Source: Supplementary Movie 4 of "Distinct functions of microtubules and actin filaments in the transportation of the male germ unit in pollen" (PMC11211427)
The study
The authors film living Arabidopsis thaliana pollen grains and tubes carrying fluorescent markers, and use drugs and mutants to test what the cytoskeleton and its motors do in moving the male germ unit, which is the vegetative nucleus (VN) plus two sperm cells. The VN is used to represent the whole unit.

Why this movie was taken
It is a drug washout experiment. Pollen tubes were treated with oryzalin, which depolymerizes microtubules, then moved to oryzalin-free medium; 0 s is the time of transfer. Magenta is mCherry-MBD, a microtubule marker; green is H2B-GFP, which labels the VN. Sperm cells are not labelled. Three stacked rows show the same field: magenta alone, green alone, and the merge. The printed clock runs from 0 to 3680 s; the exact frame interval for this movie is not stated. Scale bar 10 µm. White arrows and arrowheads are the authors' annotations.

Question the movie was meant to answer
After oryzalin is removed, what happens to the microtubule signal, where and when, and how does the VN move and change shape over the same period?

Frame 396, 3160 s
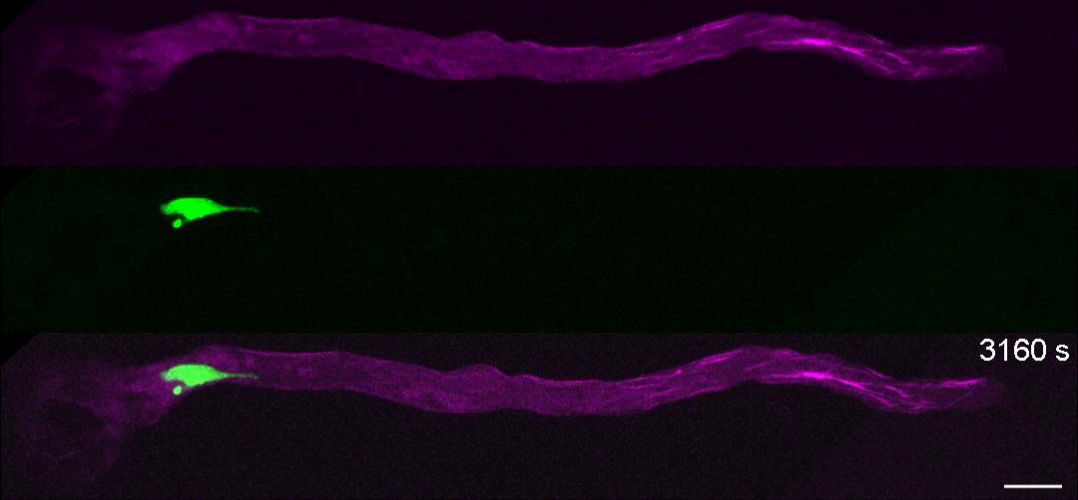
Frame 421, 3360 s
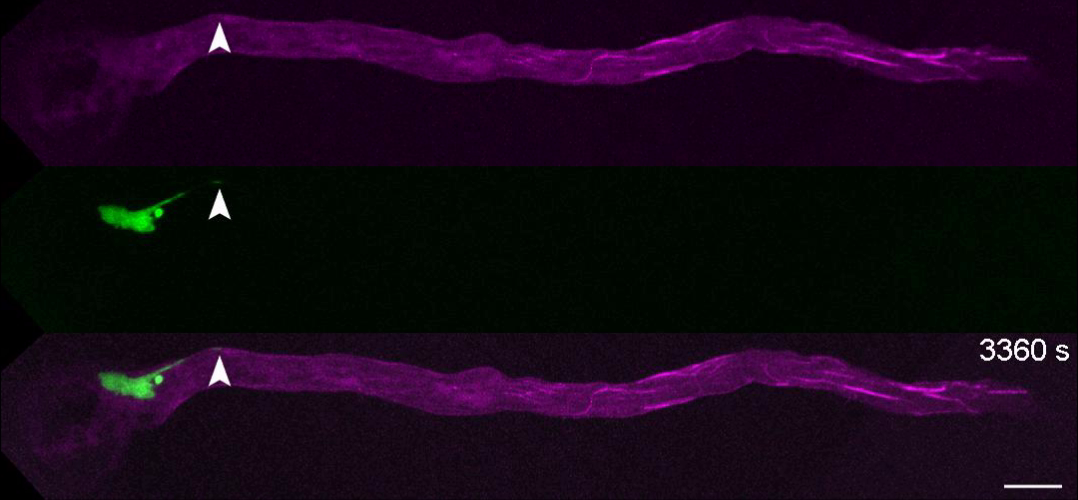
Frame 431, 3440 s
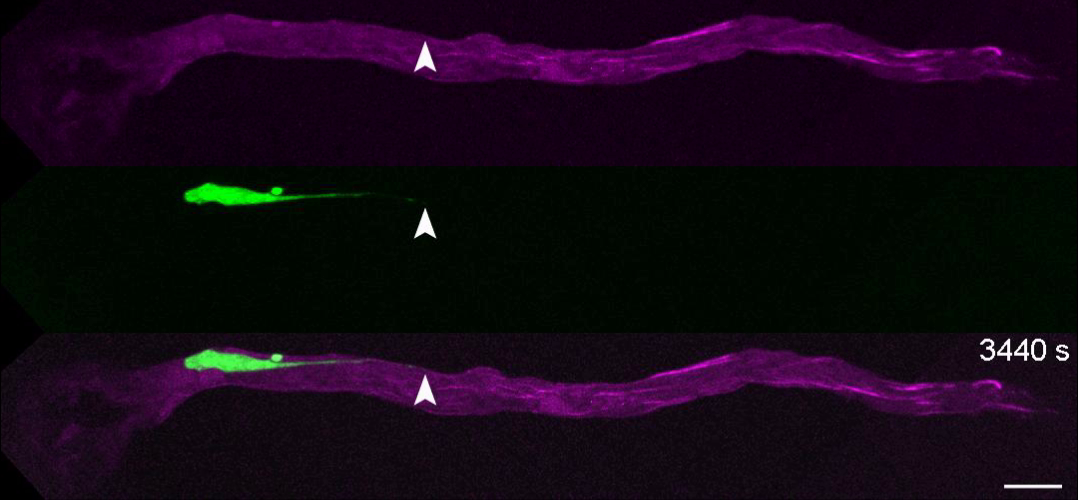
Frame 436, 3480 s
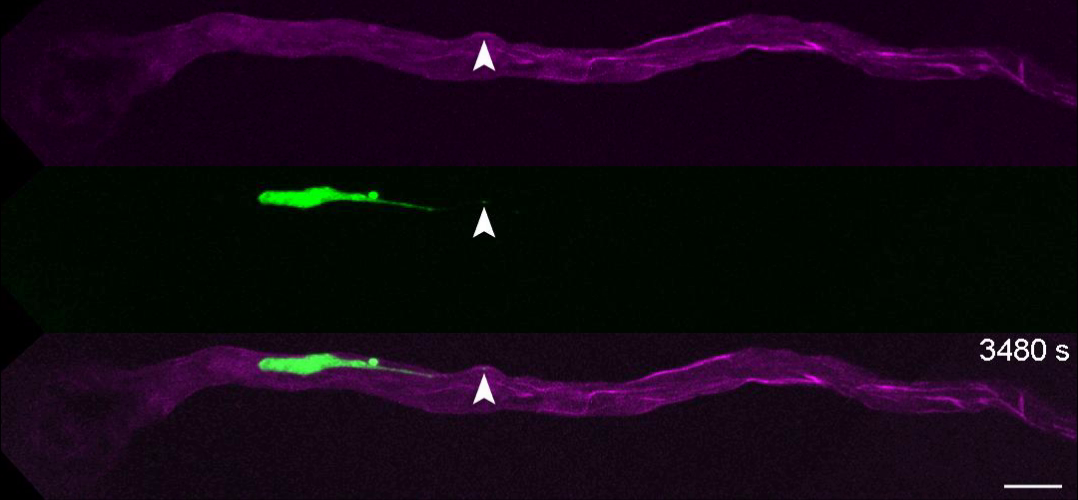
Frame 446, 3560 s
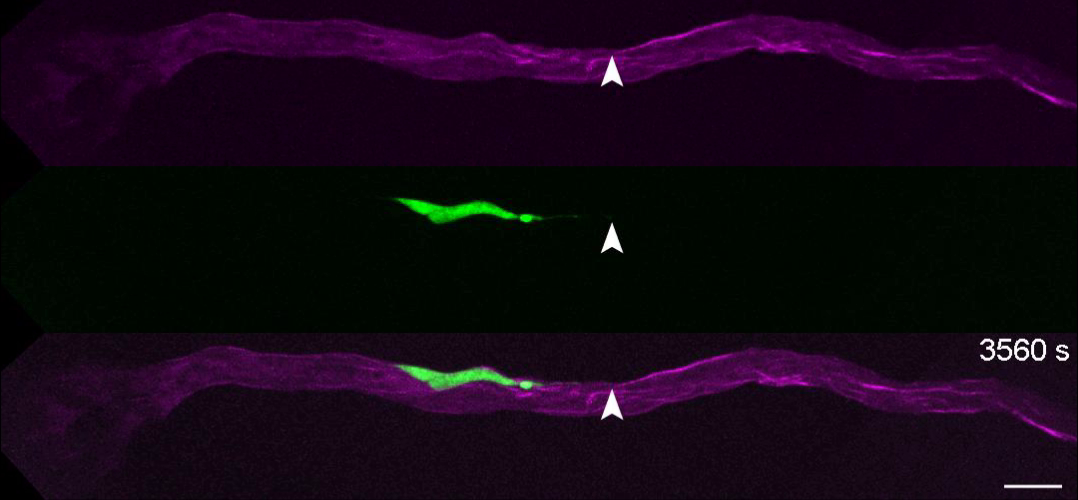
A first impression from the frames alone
The committed entry is led by one very thin nuclear process whose tip runs far ahead through shank with no distinct microtubule track. Seen: at 3360 s a faint H2B-GFP fleck lies beyond a straight process while the VN body sits back near the grain. By 3440 s the fleck is about 34 µm further on (roughly 25 µm/min) and the body follows more slowly, so the nucleus is drawn out to about 40 µm. The bead rides at the neck, not at the front. mCherry-MBD in this stretch is mostly diffuse, and distinct filaments begin only near the former swollen tip. Inference: force is applied at a tiny site on the nuclear envelope. Either a single dim microtubule below detection suffices, or the first capture uses actomyosin and microtubules take over later. Both differ from a simple reading in which the visible regrown bundle tows the nucleus. The process and fleck are not joined in every frame, and 40 s sampling leaves the identity of the tip unproven.

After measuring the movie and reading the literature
Pollen nucleus enters tube behind a thin thread
In one pollen tube recovering from a microtubule drug, the nucleus entered the tube behind a hair-thin extension whose tip ran ahead along one edge; a faint, patchy microtubule line lay along part of that route, but whether it pulled the nucleus was not tested.

Contact and pulling force could not be tested: the files are two-channel projections at 40 s, without actin. What follows is one tube and one sustained entry.

After oryzalin is washed out, the vegetative nucleus shuttles near the grain for about 55 minutes and then enters the tube in one run. The first reader said a very thin process leads, its tip far ahead, through shank without a distinct microtubule track. The first half is right. The tip goes from about 32 µm (3360 s) to 65-67 µm (3440 s), 0.42 µm/s, while the centroid moves from 16 to 34 µm; the nucleus is about 40 µm long at 3440 s. The fleck is detached at 3360 s but joined at 3440 s, so a stray particle is unlikely. A thread led entry in 2 of 2 washout tubes opened, the other under BTB-1.

The second half is only partly right. The thread comes to lie near one edge. There, at 33-50 µm, linear mCherry-MBD signal rises from 8.0±0.8 under oryzalin to 14.9±4.2 from 2800 s; the opposite edge goes from 6.8 to 7.8, later 9.9. Two of four early thread paths (3400, 3480 s) are clearly above the oryzalin baseline. Against this, two are not, only 1 of 7 paths exceeds its level just before entry, and at 22-33 µm the opposite edge rose instead. So a weak, patchy line covers part of the route. Fig. 4k's enlargements show lines the movie hides. An imaging step at 3320 s makes before/after comparison unsafe.

A thread alone does not show microtubule capture. At 1240-1280 s a process advanced 12.5 µm and withdrew with hardly any visible shank filaments. In Movie 5, with kinesin inhibited, a thread marked as in contact retreated at about 920 s; a later one led entry. Actomyosin could make the process and microtubules keep it; this is untested.

The paper already states the main point: steady movement begins when the VN tip touches microtubules (n = 5), with arrowheads at these thread tips. It concedes that the edge may follow actin, as a reviewer noted, and its model includes kinesin and possibly myosin. Stretched nuclei, and less stretch in wit12, are in PMC7529407.

What is left is small: tip kinetics in one tube and a measured, patchy local track. I favour tip engagement of sparse edge microtubules (about 0.5), with actomyosin-made threads the main rival (about 0.35).

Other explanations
1. Actomyosin or streaming pulls out the thread; microtubules at most keep it from retracting (about 0.35). For: a process grew at 0.31 µm/s with hardly any visible shank filaments; with BTB-1 a long thread forms and the VN is longer (paper: 33.9 v 24.8 µm); 0.42 µm/s exceeds the mean VN speed of about 0.1, lies in the oryzalin range up to about 0.6 (Fig. 4h) and below vesicle speed of about 1.3 (Fig. 6j). Against: sustained entry came only late, after regrowth. Untested: no actin channel.
2. Fleck is a separate particle (about 0.05). For: gaps at 3360 s and in some later frames. Against: collinear, joined at 3440 s, and the nucleus follows.
3. The missing track is a display effect of focus, compression and edge position. This can coexist with either reading. For: step at 3320 s; Fig. 4k shows more than the movie. Against: two early paths stay near baseline even on the right path.
4. Unlabelled sperm cells deform the VN; the paper raises this. It fits trailing deformation better (about 0.05).

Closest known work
Nearest: PMC11211427 (source; passages and figures opened), same thread and tip contact shown and interpreted. Left as new: tip kinetics in one tube and the measured patchiness of the local track.
PMC7529407 (passages opened): WT vegetative nuclei 'thin and highly stretched', less so in wit12, possibly from reduced force. No washout or thread dynamics in the passages read.
PMC7921805 (passages opened): kinesin tug-of-war for sperm cells, model forward motor speed 0.08 µm/s; different cargo.
PMC8062503 (passages opened): immotile nuclei with wit1 wit2; no leading thread in those passages.
PMC4765795 (not opened; abstract opening only): SUN-WIP-WIT at the pollen VN.

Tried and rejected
- First ridge test excluded the outer tube, so it missed the thread's path; percentiles 0.15-0.63 discarded.
- Percentile against other positions across the tube gave 0.78-0.87 at the tip for 3360-3480 s v 0.25-0.47 for 3160-3280 s, but is confounded by the tube edge; later frames were mixed (0.54, 0.54, 0.12, 0.63, 0.90). It gave 0.44 on average in untreated Movie 3, below chance, and 0.60 in Movie 5. It therefore failed to recover the paper's 89% contact and is not relied on.
- Replaced by same-path-through-time and opposite-edge controls, whose positive control is strong bundles, not single microtubules; a dim single microtubule could be missed.
- Front values after 3600 s in a check are capped by the analysis window.
- Movie 5's scale bar was not isolated, so its tip advance is left in pixels (372 to 537 px in 40 s).

